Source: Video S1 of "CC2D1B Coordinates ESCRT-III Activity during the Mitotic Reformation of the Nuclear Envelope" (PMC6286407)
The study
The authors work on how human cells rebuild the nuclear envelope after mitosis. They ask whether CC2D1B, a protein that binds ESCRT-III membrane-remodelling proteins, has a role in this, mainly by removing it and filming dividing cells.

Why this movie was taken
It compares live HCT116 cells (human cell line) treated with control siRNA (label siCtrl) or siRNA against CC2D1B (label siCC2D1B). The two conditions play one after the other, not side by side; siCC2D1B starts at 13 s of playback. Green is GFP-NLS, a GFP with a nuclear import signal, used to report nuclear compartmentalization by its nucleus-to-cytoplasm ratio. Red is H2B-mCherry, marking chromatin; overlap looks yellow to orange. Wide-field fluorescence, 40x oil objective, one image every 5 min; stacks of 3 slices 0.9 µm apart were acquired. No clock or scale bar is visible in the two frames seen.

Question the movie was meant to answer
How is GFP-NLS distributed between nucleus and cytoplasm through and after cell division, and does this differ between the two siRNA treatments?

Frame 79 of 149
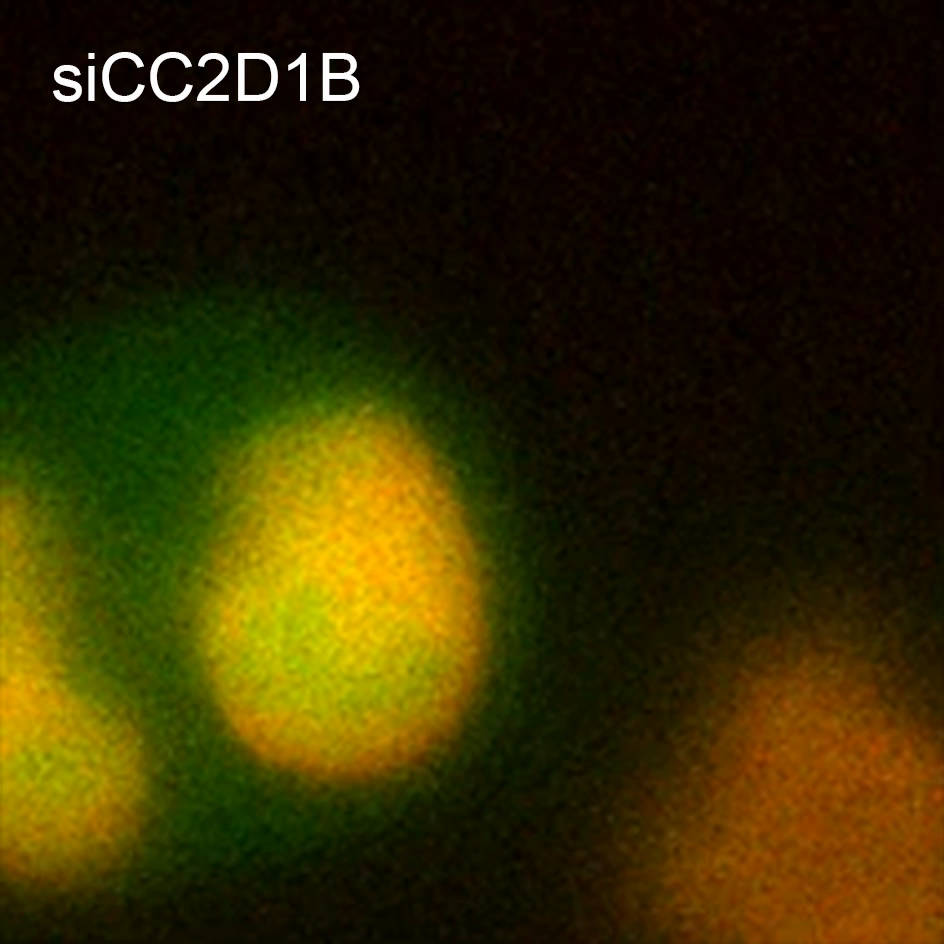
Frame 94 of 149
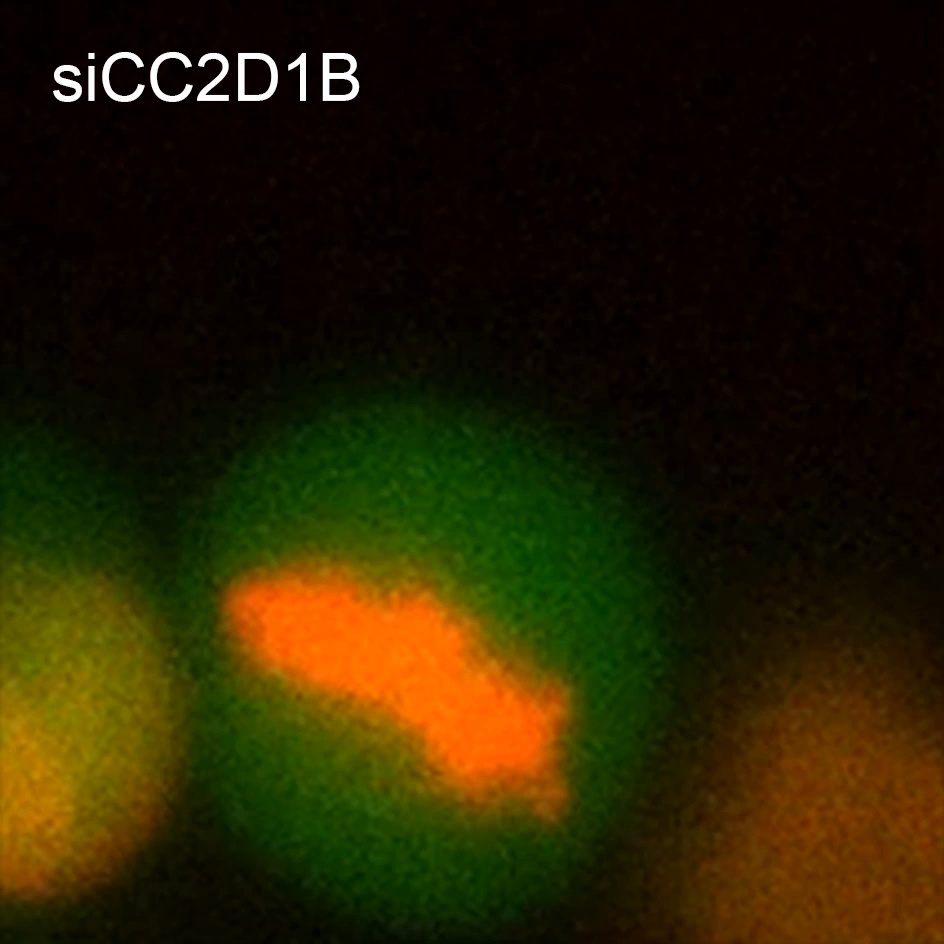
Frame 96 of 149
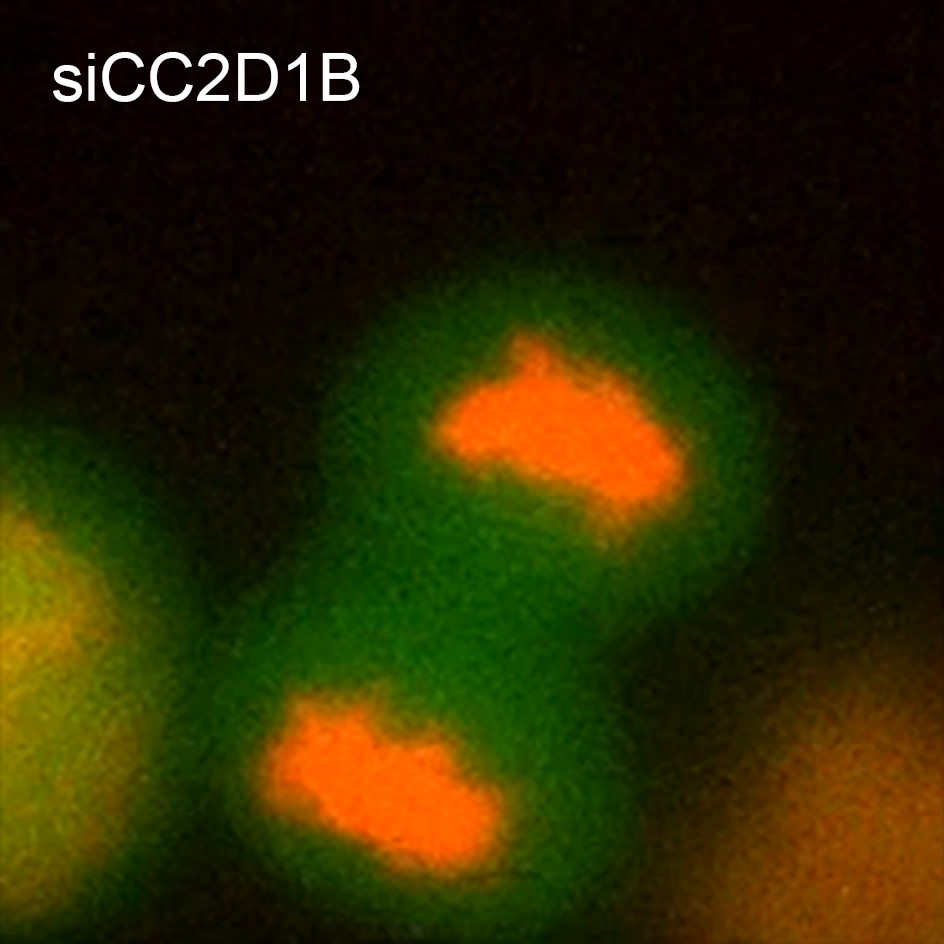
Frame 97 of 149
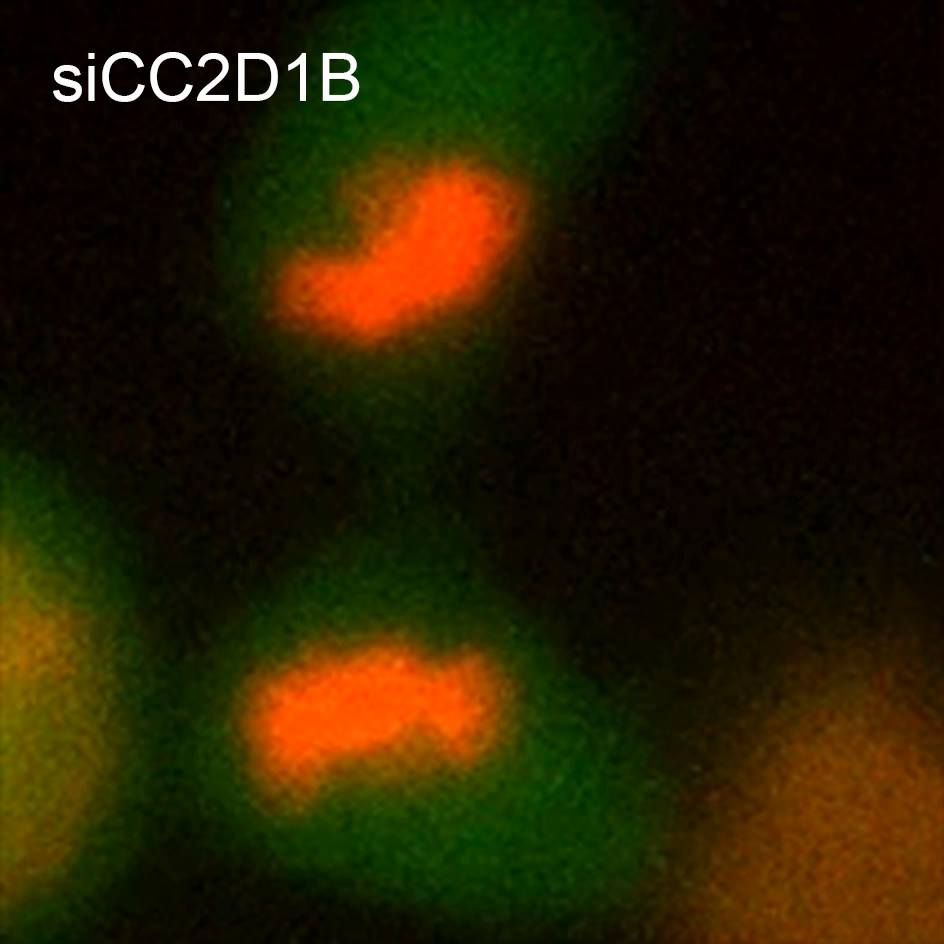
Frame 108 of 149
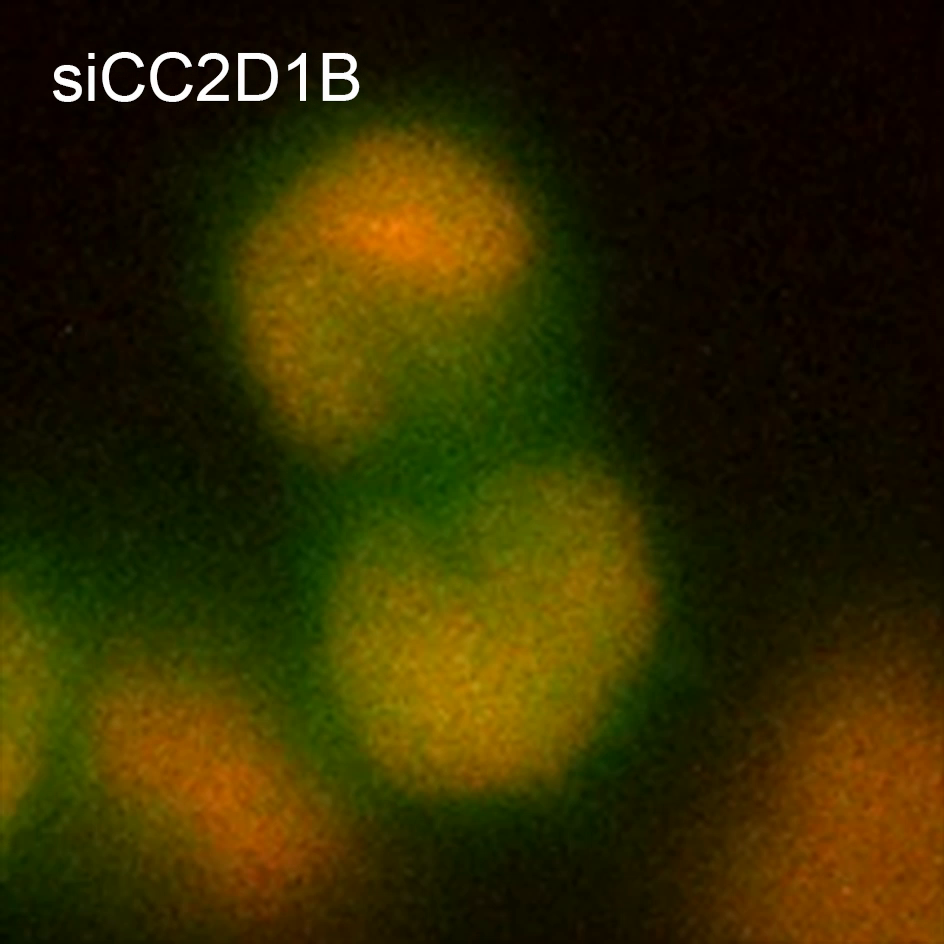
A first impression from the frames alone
Depleted chromatin opens early and well before GFP-NLS returns, so chromatin expansion and import come apart. Frames: two time points after late anaphase (frame 98), depleted H2B-mCherry is already patchy and spread into ring-like shapes. At the matching control stage (frame 18) it is still in compact, intensely labelled rods. GFP-NLS nevertheless stays nearly even across the depleted daughters until about frame 102. In the control, visible opening and reporter return occur close together (frames 18-22). Established: nuclear import normally contributes to nuclear swelling. Inference: loss of CC2D1B may leave early, import-independent decondensation intact or even hasten it, with the barrier lagging behind. Alternatively, the masses are simply seen at a different angle.

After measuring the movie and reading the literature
Early chromatin opening after CC2D1B loss is unproven
After division, chromosomes in one CC2D1B-depleted cell looked looser about 4 minutes sooner than in one control, but that is shorter than the gap between pictures and two of three faster-filmed pairs of cells showed no difference.

Tests that could not be run come first: there are no z-stacks, no rescue clip, and only one cell per condition in each film, so neither volume nor population timing can be tested here.

The reader saw histone-labelled chromatin of a CC2D1B-depleted cell open two frames after late anaphase while control chromatin was still rod-like, and proposed that opening runs ahead of import. The contrast is real in 2 of 2 daughters on each side. It is small when measured: 1.26-fold versus 1.15-fold area at 10 minutes. The depleted cell reaches 1.5-fold about 4 minutes sooner, less than the 5-minute interval, and is behind by 30 minutes. Depleted frame 95 resembles the anaphase-onset ring in a 1-minute film, so staging may explain part of the lead. Shape is unreliable too: the upper nucleus loses 38% of its projected area in one frame and turns from ring to C, which suggests a cupped disc rotating. Clipping in the control helps only partly.

The import claim also weakens. Green enrichment rises alike until about 25 minutes and then lags in the depleted cell (2.23 versus 1.77 at 40 minutes), as in the published mean curves. Against this, at matched chromatin area depleted enrichment is lower in three frames, 99-101, and another unmixing coefficient keeps it near or below 1 until frames 103-104. Expansion and import therefore may separate somewhat here.

Three other films allow a timing test. In two the curves overlap: the 1-minute film (1.16 control, 1.21 depleted at 11 minutes, 1.46 and 1.37 at 15) and the 15-second CHMP2A film, where clips starting at the same scaled plate separation reach 1.4-fold after 13.5 minutes each. In the third, the CHMP4B film, the depleted cell is about 3.5 minutes ahead by plate separation. Counted from furrow start, it leads in two of three, but those depleted cells furrow late; the paper itself reports an average 1-minute furrow delay.

The paper states that GFP-NLS recovery was delayed 'without altering the rate of nuclear expansion', scored as histone area. Figure S1F, holding those data, was not available. Import-blocked cells also partly decondense (PMC11429855).

Verdict: intact expansion with lagging import is the authors' result. Hastened opening is not established: two of four pairs fit it, two do not, and orientation, staging and furrow delay are uncontrolled. No mechanism was tested.

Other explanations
1) CC2D1B loss truly hastens early decondensation by a few minutes: about 10%. For: main movie, mmc11, furrow-aligned mmc12. Against: mmc13 and anaphase-aligned mmc12 overlap; reversal by 30 min; paper's population statement.
2) Staging offset alone: about 10%. For: frame 95 resembles the anaphase-onset ring in S11 frames 13 and 46 whereas control frame 15 is still a plate, so frame 98 may be near +15 min. Against: both 16 and 96 already show furrows, so the offset is only a few minutes.
3) Display clipping and zoom alone: under 5%. For: 46% vs 34% clipped. Against: clip test leaves most of the step; areas are self-normalised.
4) Delayed furrow in depleted cells making everything look early relative to the furrow: likely contributor to the mmc11 and mmc12 furrow-aligned leads; the paper measured a 1-min delay and called it insufficient for its ESCRT timing result.

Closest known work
PMC6286407 (source, opened): same cells, same two variables; reports the dissociation as delayed import with unaltered expansion rate; a short lead in onset is not mentioned in the passages read. PMC11429855 (opened, passages): degrading RanGAP1 or Nup93 blocks import; chromosomes still partially decondense but nuclei do not noticeably grow after telophase; so import-independent early decondensation is known, in another perturbation. PMC5069351 (opened, passages): CHMP7 loss lowers GFP-NLS compartmentalization at 90 min (1.93 to 1.51); passages read give no chromatin area. PMC11897408: abstract only, eIF4A alters decondensation speed. Left as new: only the unproven few-minute lead.

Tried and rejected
Frame 95 as proof of a tilted metaphase plate: rejected, S11 shows a similar ring as plates separate. Raw areas between clips: rejected, zoom differs. Absolute plate separation as clock: rejected; scaled separation used instead, still imperfect because cells elongate differently. A single unmixing coefficient: rejected as main result because mitotic slopes differ, but reported. Merged-neighbour areas in a check not used. Earlier conclusion that no other movie shows a lead: withdrawn after measuring mmc11.

